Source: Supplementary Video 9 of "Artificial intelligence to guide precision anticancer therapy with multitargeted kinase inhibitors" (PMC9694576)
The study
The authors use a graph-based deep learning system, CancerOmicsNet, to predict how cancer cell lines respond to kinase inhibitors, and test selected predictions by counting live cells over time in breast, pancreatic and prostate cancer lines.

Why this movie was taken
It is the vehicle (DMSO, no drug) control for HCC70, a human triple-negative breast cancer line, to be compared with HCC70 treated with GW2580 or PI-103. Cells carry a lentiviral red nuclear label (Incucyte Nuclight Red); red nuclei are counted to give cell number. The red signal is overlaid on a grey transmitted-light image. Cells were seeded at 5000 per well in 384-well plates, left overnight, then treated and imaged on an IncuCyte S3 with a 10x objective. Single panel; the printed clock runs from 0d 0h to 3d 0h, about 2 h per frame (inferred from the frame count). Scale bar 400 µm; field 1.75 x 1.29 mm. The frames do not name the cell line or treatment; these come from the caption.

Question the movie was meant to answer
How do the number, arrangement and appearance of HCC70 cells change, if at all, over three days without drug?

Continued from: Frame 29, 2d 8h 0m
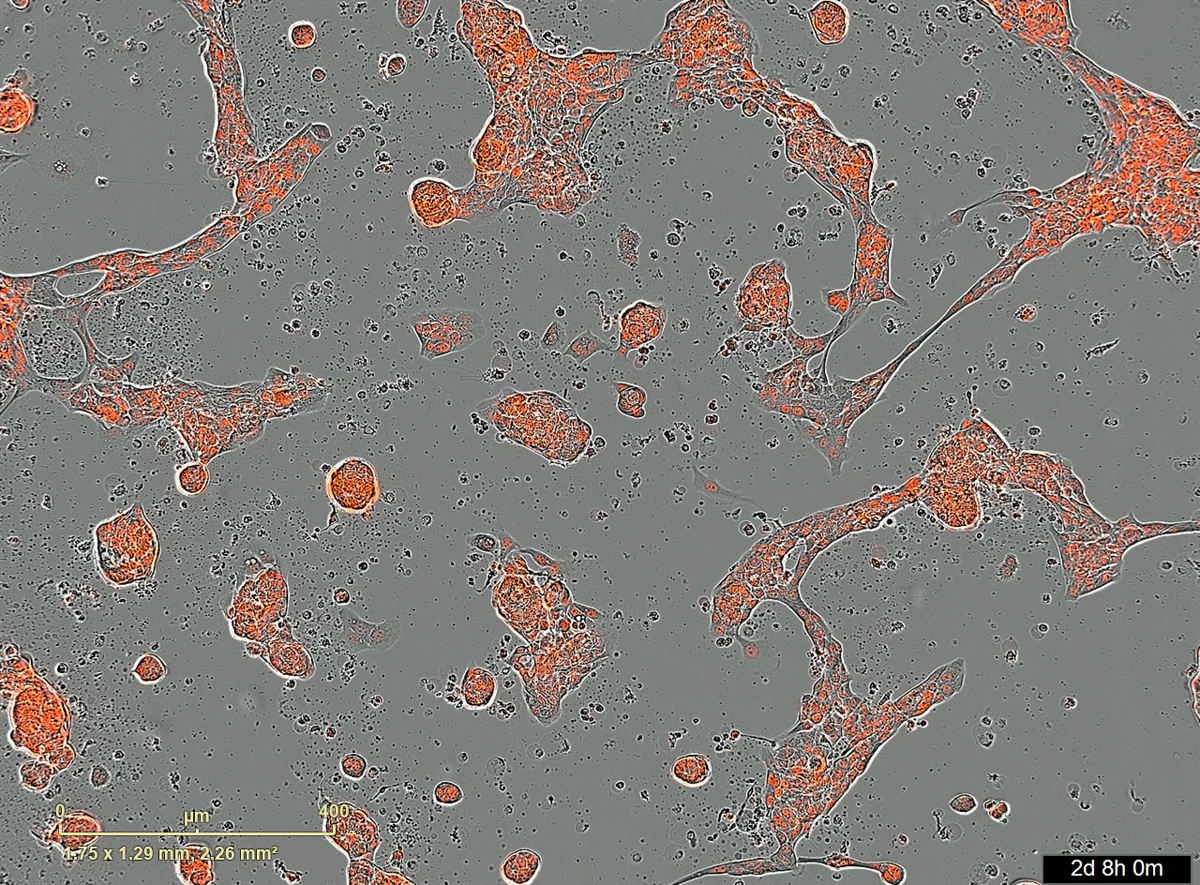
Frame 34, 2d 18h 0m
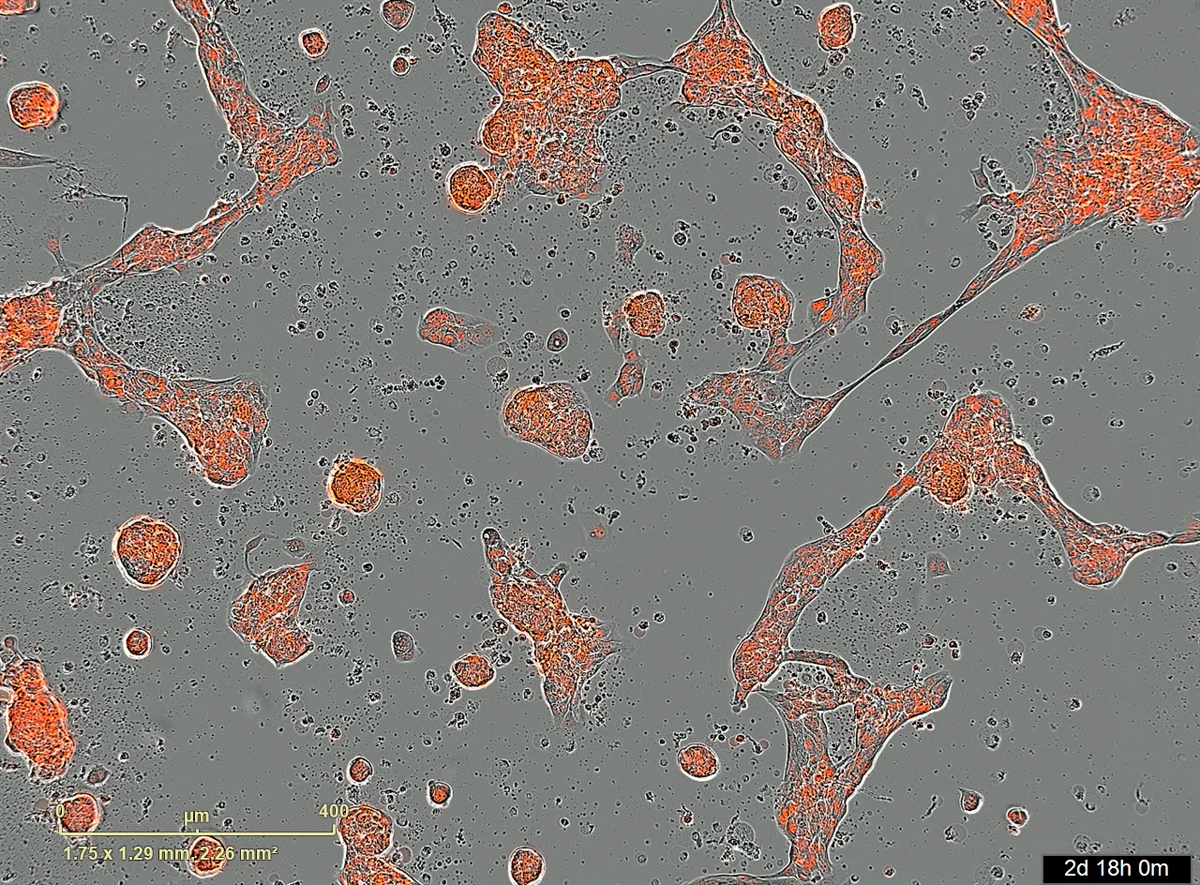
The HCC70 cells are now absorbing a captured clump into the collective. The small round group held by the left sheet flattens into its margin by 2d 14h, becoming a thick corner of the sheet by 2d 18h, while the sheet's right-hand limb withdraws. Its cells probably exchanged free cortex for cadherin contacts and substrate grip, showing that this rounded cluster kept the capacity to adhere. Behind it, the network's internal gaps close into a dense hub.

At lower right, the end of the band advances behind a single flat labelled cell, which touches the network below by about 2d 14h; by 2d 16h the network's own margin has spread up to the band. This second link beside the existing strand probably shares its load. The upper-right junction instead draws back its downward protrusion by 2d 18h and spreads sideways, so that gap remains unbridged. At upper centre, the sheet compacts as its tapering arm shortens to slender strands.

Groups without firm anchorage still round: the lower-left clump draws in its point by 2d 12h, and a mid-field sphere stays round although a small, free-ended cell group hangs from it by 2d 16h. Net growth remains unresolved.

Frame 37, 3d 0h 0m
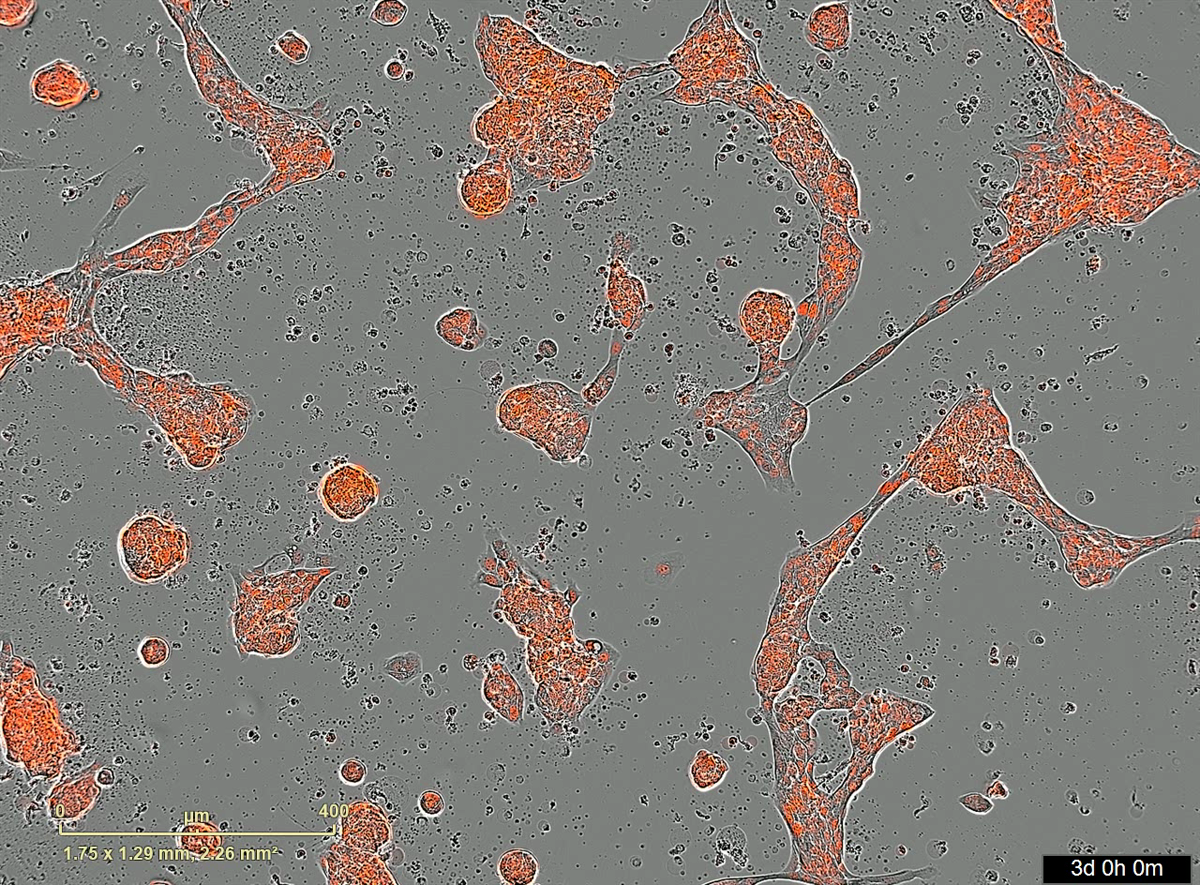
The HCC70 cells are still making and breaking contacts at three days. At mid-field, the small cell group hanging from a spherical clump reaches the larger island by 2d 22h, linking the two. Only then does the clump lengthen, from almost round at 2d 20h to a spindle nearly twice as long as wide at 3d 0h. The chain holds, so rounding there was reversible; probably the second anchor gave its cortical tension something to pull against. Within the lower-right band, the folded clump merges into a smooth triangular hub, and the band's second link broadens.

Where contact is lacking, the small flat group beside that chain rounds up by 3d 0h. The upper-right junction points downward again without bridging the gap, while its left lobe becomes a ball on a stalk. On the left, the sheet's free end draws in as a labelled cell leads a new process from the network's node.

Over three untreated days, scattered cells became cords and compact clusters, many still motile and adhesive. The labelled nuclear area grew about 1.7-fold, from 6% to 10% of the field, despite increasing overlap, so modest net growth is likelier than loss; nuclear flattening and inflow may add to it. Bare surface argues against vigorous expansion.

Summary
HCC70 cells build a tissue-like pattern by balancing substrate grip and crawling against cell–cell adhesion and contraction; integrins, cadherins and actomyosin are the likely agents, though none is labelled. At 0 h many cells are single and round among small islands. By 10 h they have spread and captured neighbours, and by 20 h much of the population forms cords and thin sheets with concave free edges, as expected under tension.

From about 1d 4h to 1d 18h, coupled groups stay stretched and form chains and loops, while many isolated islands round into dense clusters. Contacts remain provisional: the right-hand loop opens by 1d 20h, and protrusions into the gap below the upper-right junction repeatedly fail. Compaction is also reversible: a captured clump is absorbed between 2d 14h and 2d 18h, and another lengthens into a spindle between 2d 20h and 3d 0h. At 3d 0h thick cords, dense hubs and compact clusters remain, separated by bare plastic.

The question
The movie answers most of this. Arrangement and appearance change clearly: scattered cells and small islands (0d 0h) become open cords and flat sheets (0d 20h), then chains and rounded clusters (1d 18h), then thicker, denser aggregates (2d 8h, 3d 0h). Continued spreading, capture and protrusion show that many cells stay viable and motile.

Cell number probably rises modestly. The labelled nuclear area grows about 1.7-fold over three days (6.2% to 10.4% of the field). Early nuclear flattening may explain much of the first 10 h, but the area rises by over a third more after that, although nuclei increasingly overlap. The rise holds away from the field edges, but inflow and out-of-focus label in thick clumps are not excluded. A 50 h doubling time (PMC7036777) would give about 2.7-fold, so expansion looks slower than that, or overlap hides some of it; confluence was not reached. One control field cannot show a drug effect. In the companion PI-103 movie the same measure falls by about 43%, but that field began with half the label.

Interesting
Rounding often accompanies lack of firm neighbours. At mid-field a sphere stays round with a free-ended group attached and lengthens only when that group reaches an island (2d 22h). This could be a reversible balance between cortical tension and anchorage. It is not a rule: an isolated island re-extends untouched at 1d 8h and 1d 14h, and a tethered lobe still rounds. Low-dose blebbistatin, E-cadherin blocking or different collagen coatings would test it.

Compaction biases an object count. Separate labelled objects peak near 8 h and fall to under half by 3 d, while labelled area climbs, so stacked nuclei are merging. A drug that alters spreading might therefore appear to alter proliferation; how far the authors' own count is affected is unknown. Dissociated-cell counts or DNA content, compared with Nuclight counts at 20 h and 3 d, would measure it.

Leader-like cells may probe gaps. A labelled cell heads the process that reaches the junction at 2d 0h, then stays spread on a thin tether while its followers withdraw by 2d 6h. Another flat cell precedes the lower-right band until contact at 2d 14h. I am confident of their positions, unsure of a distinct leader state. Faster imaging with mosaic labels, keratin-14 staining and Rac inhibition would test it.

